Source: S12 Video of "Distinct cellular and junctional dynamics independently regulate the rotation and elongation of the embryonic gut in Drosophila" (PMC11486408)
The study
The authors examine how the hindgut epithelial tube of the Drosophila embryo changes shape, at the level of the whole organ and of single cells, using mutants, live imaging, organ culture with inhibitors and computer models.

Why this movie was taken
It is the drug-treated half of an ex vivo pair; the other half is a mock-treated (DMSO) hindgut. The posterior part of a wild-type late stage 12 embryo, mainly hindgut, was dissected and cultured with 100 µM Y-27632, which blocks Rho kinase, an activator of myosin II. Grey shows RedStinger, a nuclear marker expressed in the hindgut epithelium. Green, yellow and blue circles were added by the authors to mark three central columns of nuclei, grouped by their line-up along the anterior-posterior axis at 0 min. Single panel, anterior on top. Confocal imaging, with z depth adjusted at each time point to follow the nuclei; 13 frames, one every 5 min, clock at lower right from 0 to 60 min. No scale bar is visible.

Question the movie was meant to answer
How, if at all, do the marked nuclei change position relative to one another over an hour under this treatment?

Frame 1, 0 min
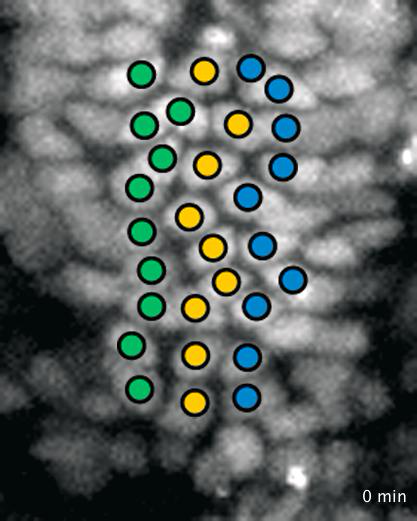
The embryonic hindgut is a single-layered epithelial tube whose cells adhere through E-cadherin junctions, with actomyosin pulling on their cortex. In normal embryos, other work shows that from late stage 12 this bilaterally symmetric tube twists left-handed by roughly 90°, with handedness set by Myosin 1D. Dorsally viewed cells slide leftward relative to the neighbour just posterior to them, without needing junction remodelling (PMC5997448). Small steps of this kind add up along the tube, so sliding should appear as columns leaning, anterior end leftward, even while the order of nuclei is kept. Explanted wild-type hindguts also rotate (PMC5997448), so the force lies in or near the tube. Rho kinase phosphorylates the myosin II regulatory light chain, and Y-27632 should lower contractility; the experiment asks whether the columns still lean.

At the start, the epithelium is intact and closely packed. RedStinger reports only nuclei, so they stand in for cell positions and junctions go unseen. Nuclei in the central wall look compact and rounded, while those toward the flanks are elongated crosswise, probably because the wall curves away and its tall cells are viewed more from the side. The three marked columns, of nine or ten nuclei each, lean only about 3-4°, anterior end rightward. This is the reference arrangement; one frame cannot show the drug's effect.

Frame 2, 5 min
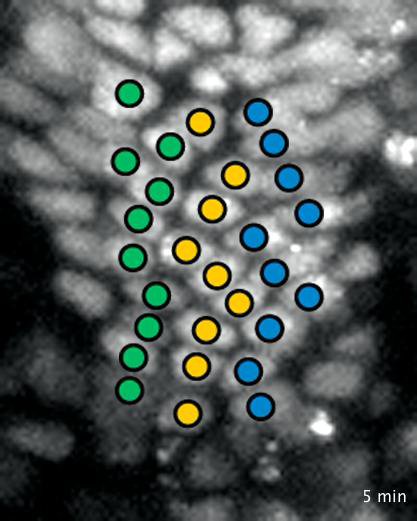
The epithelium mostly deforms as a sheet in these first five minutes, without a common leftward lean that would mark sliding. Anterior nuclei shift posteriorly by roughly a cell spacing while the posterior ones move about a third of that, so each column shortens by about 6-12% and the columns spread apart. The columns tilt by only 0-2°, and cells on average do not move sideways relative to their posterior neighbours. Anteriorly, the left outer column lags the other two by nearly half a spacing along the tube. That skews the rows across the wall rather than the columns, and may be uneven settling.

The shortening and widening may be the tube relaxing or settling after dissection, perhaps as lower myosin II tension softens it, but a drug effect this early can't be separated from handling. A tilt of the tube could also foreshorten the columns: flanking nuclei now lie obliquely, slanting toward the posterior midline on both sides, and focus was readjusted. Only a lean that builds up over several frames would indicate sliding.

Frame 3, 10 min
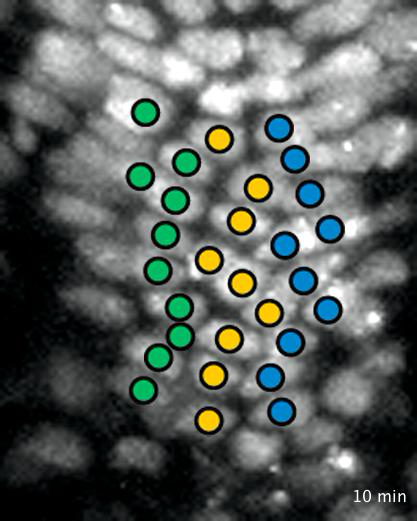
The hindgut epithelium again moves as a coherent sheet, and its cells do not slide sideways over their posterior neighbours. All three columns shift rightward by a bit more than half a cell spacing, anterior and posterior cells together, so the average sideways step between neighbours is nil. Only the left outer column leans further, by less than 2°, as its anterior-most cells shift less than the rest. Posterior travel is nearly equal across columns.

Anterior nuclei still move posteriorly more than posterior ones, shortening each column by another 4-6%, but the earlier spreading between columns has largely stopped. Some mid-length nuclei shift sideways a little more than those at the ends, and a few posterior nuclei in the left outer column draw closer together, suggesting mild local bending or packing changes.

The common sideways motion may be drift of the explant or a slight roll of the tube; nuclei outside the columns also shift. Either way, adhesion probably carries neighbours along together. Ten minutes is too early to credit reduced contractility with the lack of sliding.

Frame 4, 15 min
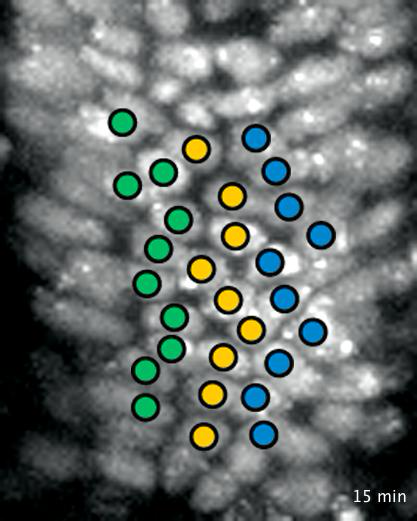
The hindgut wall now leans leftward at its anterior end, the direction in which normal dorsal cells slide (PMC5997448). The left and central columns tilt by about 3-4° and the right one by about 1°, because anterior cells move leftward by roughly half a spacing while posterior ones move less. The step between each cell and its posterior neighbour averages only about a twentieth of a spacing and varies widely, so this may be weak sliding, bending of the tube or swinging of the explant. It would have to continue to count as twisting.

Meanwhile all marked nuclei move posteriorly by roughly a third of a spacing. Earlier shortening partly reverses: posterior nuclei now travel farther than anterior ones, lengthening the columns by about 2-5% while the outer columns draw slightly closer. Such a reversal favours tilt, settling or elastic recovery over steady relaxation from myosin loss.

Locally, one anterior cell of the left outer column shifts inward away from its two anterior neighbours, and adjacent central nuclei come closer to alignment. This is probably local repacking, though nuclei can shift inside tall cells and junctions are unseen.

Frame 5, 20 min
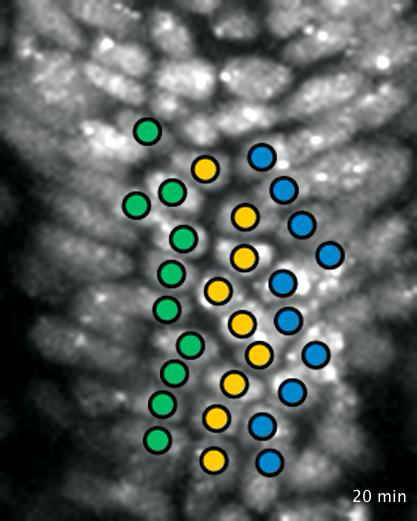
The hindgut wall is carried along as one sheet, and the leftward lean gained by 15 min is held but does not increase: all three columns tilt back by less than 1°, and cells do not on average step sideways over their posterior neighbours. The marked nuclei move posteriorly by a bit more than half a cell spacing and rightward by about a quarter, nearly equally in all columns. Unmarked anterior nuclei move similarly, pointing to a shared shift of the explant.

Within that shift, the marked region lengthens again, by about 1-8%, as posterior nuclei outrun anterior ones, and the outer columns draw slightly closer. The left outer column also straightens as several of its cells move toward the midline; its anterior-most nucleus lags posteriorly while swinging inward.

This second round of lengthening with narrowing could be slow elastic recovery or mild cell repacking. A tilt toward the focal plane would look similar, and flanking nuclei have indeed changed sharpness. Neighbours stay together, so adhesion is probably holding.

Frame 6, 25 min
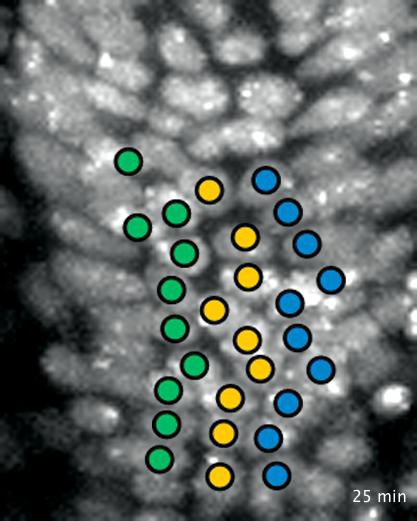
The hindgut wall again travels posteriorly as one sheet, and its leftward lean hardly advances. The central and right columns tilt by less than half a degree; the left one tilts by about 2°, mostly because its anterior-most cell moves outward. Sustained sliding should have deepened the lean in every column. Each column moves about half a cell spacing and unmarked anterior nuclei travel similarly, so most of this is shared movement of the explant.

The recent lengthening reverses: all three columns shorten by about 2-4%. This alternation fits tilting or flexing of the explant better than the steady elastic recovery or repacking suggested at 20 min.

Local cell positions remain loose. The anterior-most cell of the left outer column undoes its inward swing, moving outward by about half a spacing. In the posterior third, three nuclei lying side by side, one per column, shift leftward together by about a tenth of a spacing, while the nuclei just behind shift oppositely. That is probably slight local bending or jostling between rows, although sample motion during scanning or uncertainty in marking could mimic it.

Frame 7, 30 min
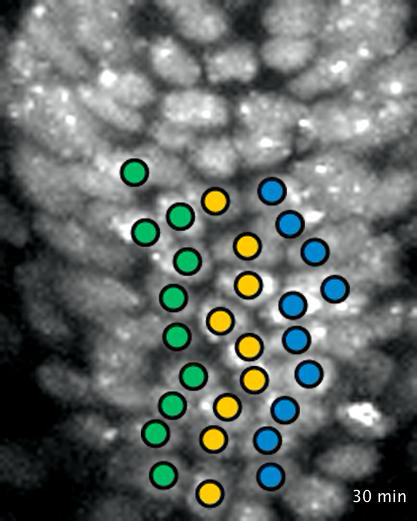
The hindgut wall swings back: the anterior cells move slightly rightward and the posterior ones of the central and right columns leftward, tilting all three columns by about 2-3° against the normal sliding direction. Much of the leftward lean gained by 25 min is undone. Directional sliding would be expected to accumulate, so this reversal fits elastic bending or flexing of the tube, though active sliding followed by recoil can't be excluded.

The wall also still travels posteriorly. Anterior nuclei move by roughly a sixth to a quarter of a cell spacing, with unmarked nuclei ahead of them. Posteriorly, the right outer column lags the other two by about a fifth of a spacing; it shortens by about 3% while its neighbours lengthen by about 2%. Rigid rotation in this direction would carry that flank farther posteriorly, so bending or an uneven tilt is more likely.

The side-by-side row that shifted at 25 min partly returns relative to the nuclei behind it, most in the left outer cell and not in the right one. This supports reversible jostling, with adhesion probably still holding neighbours together. Nuclear outlines just ahead of the columns change, probably through refocusing.

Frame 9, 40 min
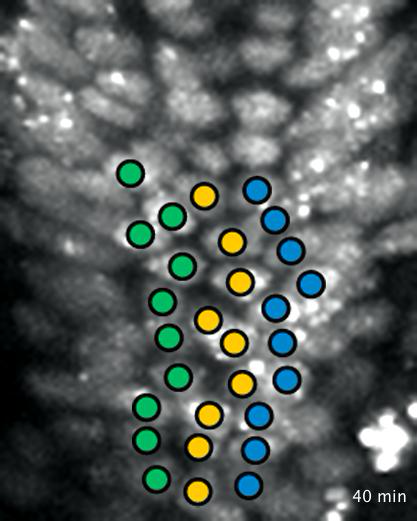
The treated hindgut wall stops travelling posteriorly and shifts leftward as a whole, without leaning that way. Anterior and posterior cells move almost equally, and the columns tilt slightly the opposite way, by 0.4-1.8°, so this is transport of the sheet and not cells stepping over their posterior neighbours.

The marked region narrows. The right outer column moves leftward about twice as far as the left one, bringing the outer columns about 8% closer, while the columns lengthen only 1-4%. That mismatch fits roll or bending of a curved wall better than cell rearrangement by convergent extension. One posterior row, with a nucleus from each column, shifts farthest in each column, mainly in the second five minutes, consistent with continued local jostling.

Beside the posterior wall, intensely RedStinger-positive bodies become multiple, then clustered. They are probably fragments of dying cells, perhaps engulfed by macrophages; culture damage and drug toxicity can't be separated here.

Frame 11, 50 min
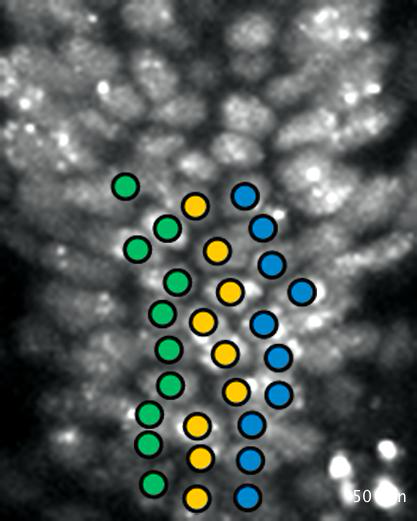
The treated hindgut wall resumes posterior travel, mostly in the second five minutes, and its anterior end leans leftward again, but only by about 1-2°. Marked and unmarked anterior nuclei move leftward while posterior ends barely shift sideways. This is the normal sliding direction, yet the average step between each cell and its posterior neighbour is only about a fiftieth of a spacing and within the scatter.

The columns advance by about a fifth to a quarter of a cell spacing, nearly equally. The left outer column shortens by about 3% as its anterior nuclei advance farther, and the right one lengthens by about 2%. Shortening on the side toward which the anterior end swings fits slight in-plane bending, though weak sliding could contribute. The outer columns draw another 5–6% closer without matching elongation, again suggesting some roll or curvature.

Beside the wall, the bright RedStinger-positive cluster separates into distinct bodies, consistent with loose debris or mobile macrophages carrying it.

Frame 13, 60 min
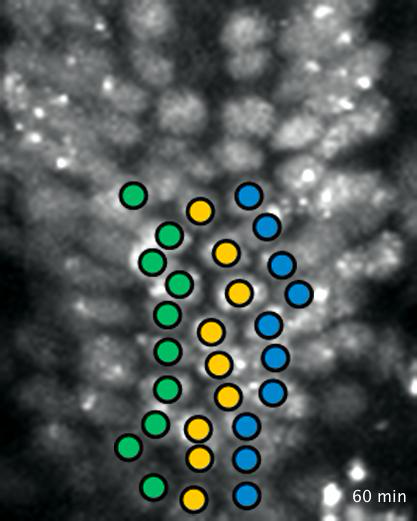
Under Rho kinase inhibition, the hindgut epithelium ends the hour still a connected sheet, without a lasting leftward lean. Anterior nuclei swing back rightward and mid-posterior ones mostly leftward, tilting all columns by 2-3° against the normal sliding direction. The columns therefore finish within about 2° of their starting tilt, whereas the mock-treated columns end leaning 15-21° farther leftward.

The left and central columns drift posteriorly by about a tenth to an eighth of a cell spacing, while the right one stays level. Rigid rotation would carry the drifting flank anteriorly, so this is mild shear or uneven tilt.

Cells still jostle locally. In the left column, the second cell from the posterior end moves outward by about half a spacing, mainly in the first five minutes. Later, an anterior cell of that column crowds its posterior neighbour, and two mid-central cells shift posteriorly by about a quarter of a spacing.

Contact with the mock-treated partner suggests that Rho kinase activity, probably through myosin II tension, is needed to turn such loose movements into one-way sliding. One explant of each kind is shown, and myosin activity was not measured.

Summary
The hindgut is an epithelial tube in which adhesion links cells and actomyosin tensions their cortex. In normal embryos it twists left-handed as cells slide leftward relative to their posterior neighbours (PMC5997448), which makes columns of nuclei lean. Y-27632 should lower Rho kinase-driven myosin II contractility; tension was not measured here.

The treated wall stayed connected and moved posteriorly by about three cell spacings, together with unmarked nuclei. During 0–10 min the marked region shortened by 12–15% and widened by about 15%, probably through settling, relaxation or tilt. By 15–25 min the columns had leaned leftward by about 2–8°, on average 4–5°, and then swung back, mostly between 25 and 30 min, with smaller swings until 60 min. Length fluctuated during 10–30 min. During 30–60 min the wall shifted leftward, flexed and narrowed, while individual nuclei jostled. Adhesion probably kept cells together while weakened contractility left their small movements uncoordinated.

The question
The marked nuclei change relative position locally and reversibly, without sustained one-way sliding. From 0 to 60 min the three columns change tilt by only about 2° or less, in mixed directions, and the average sideways step of a cell relative to its posterior neighbour is under a twentieth of a spacing, within the scatter. The 15, 30 and 60 min frames show the leftward lean appearing, largely reversing and ending near zero. In the mock-treated partner, columns lean 15–21° farther leftward, with an average step of about a third of a spacing. Order along each column is kept in both, so order alone says nothing about sliding.

In the wider views, the mock-treated tube also curves into a rightward hook by two hours, while the treated tube stays nearly straight. The pair supports a need for Rho kinase, but each movie is one explant, junctions are unseen here and focus was adjusted.

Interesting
1. The treated columns lean leftward about as much as the mock-treated ones at 15 min (roughly 5° in both), but then stall and reverse, while the mock-treated lean continues to about 12° at 25 min. Twisting may begin on residual contractility and fail as the drug acts, or the early lean may be passive bending. Confidence is low, since sideways steps between neighbours are within the scatter. Longer pre-treatment, phospho-myosin staining and replicates would separate these.

2. From 10 to 60 min the treated outer columns draw about 20% closer, while the columns lengthen only 3–6%; the mock-treated marked region narrows by about 14% and lengthens by about 12%. The treated tube may roll or curve more, or cells may shrink in surface area and grow taller; convergent extension alone fits poorly. Confidence in the mismatch is high, in its cause low. Membrane-labelled 3D stacks would separate these.

3. Small RedStinger-bright puncta multiply over the anterior and flanking wall from about 15–20 min, and are fewer in the mock-treated tracking movie. Larger bodies beside the posterior wall are multiple at 35 min, cluster at 40 min and separate later; similar bodies are abundant around the mock-treated hindgut, so they are not specific to the drug. These may be dying-cell fragments, macrophage cargo or reporter aggregates. Confidence is low. Cleaved Dcp-1, macrophage and lysosome markers would distinguish them.

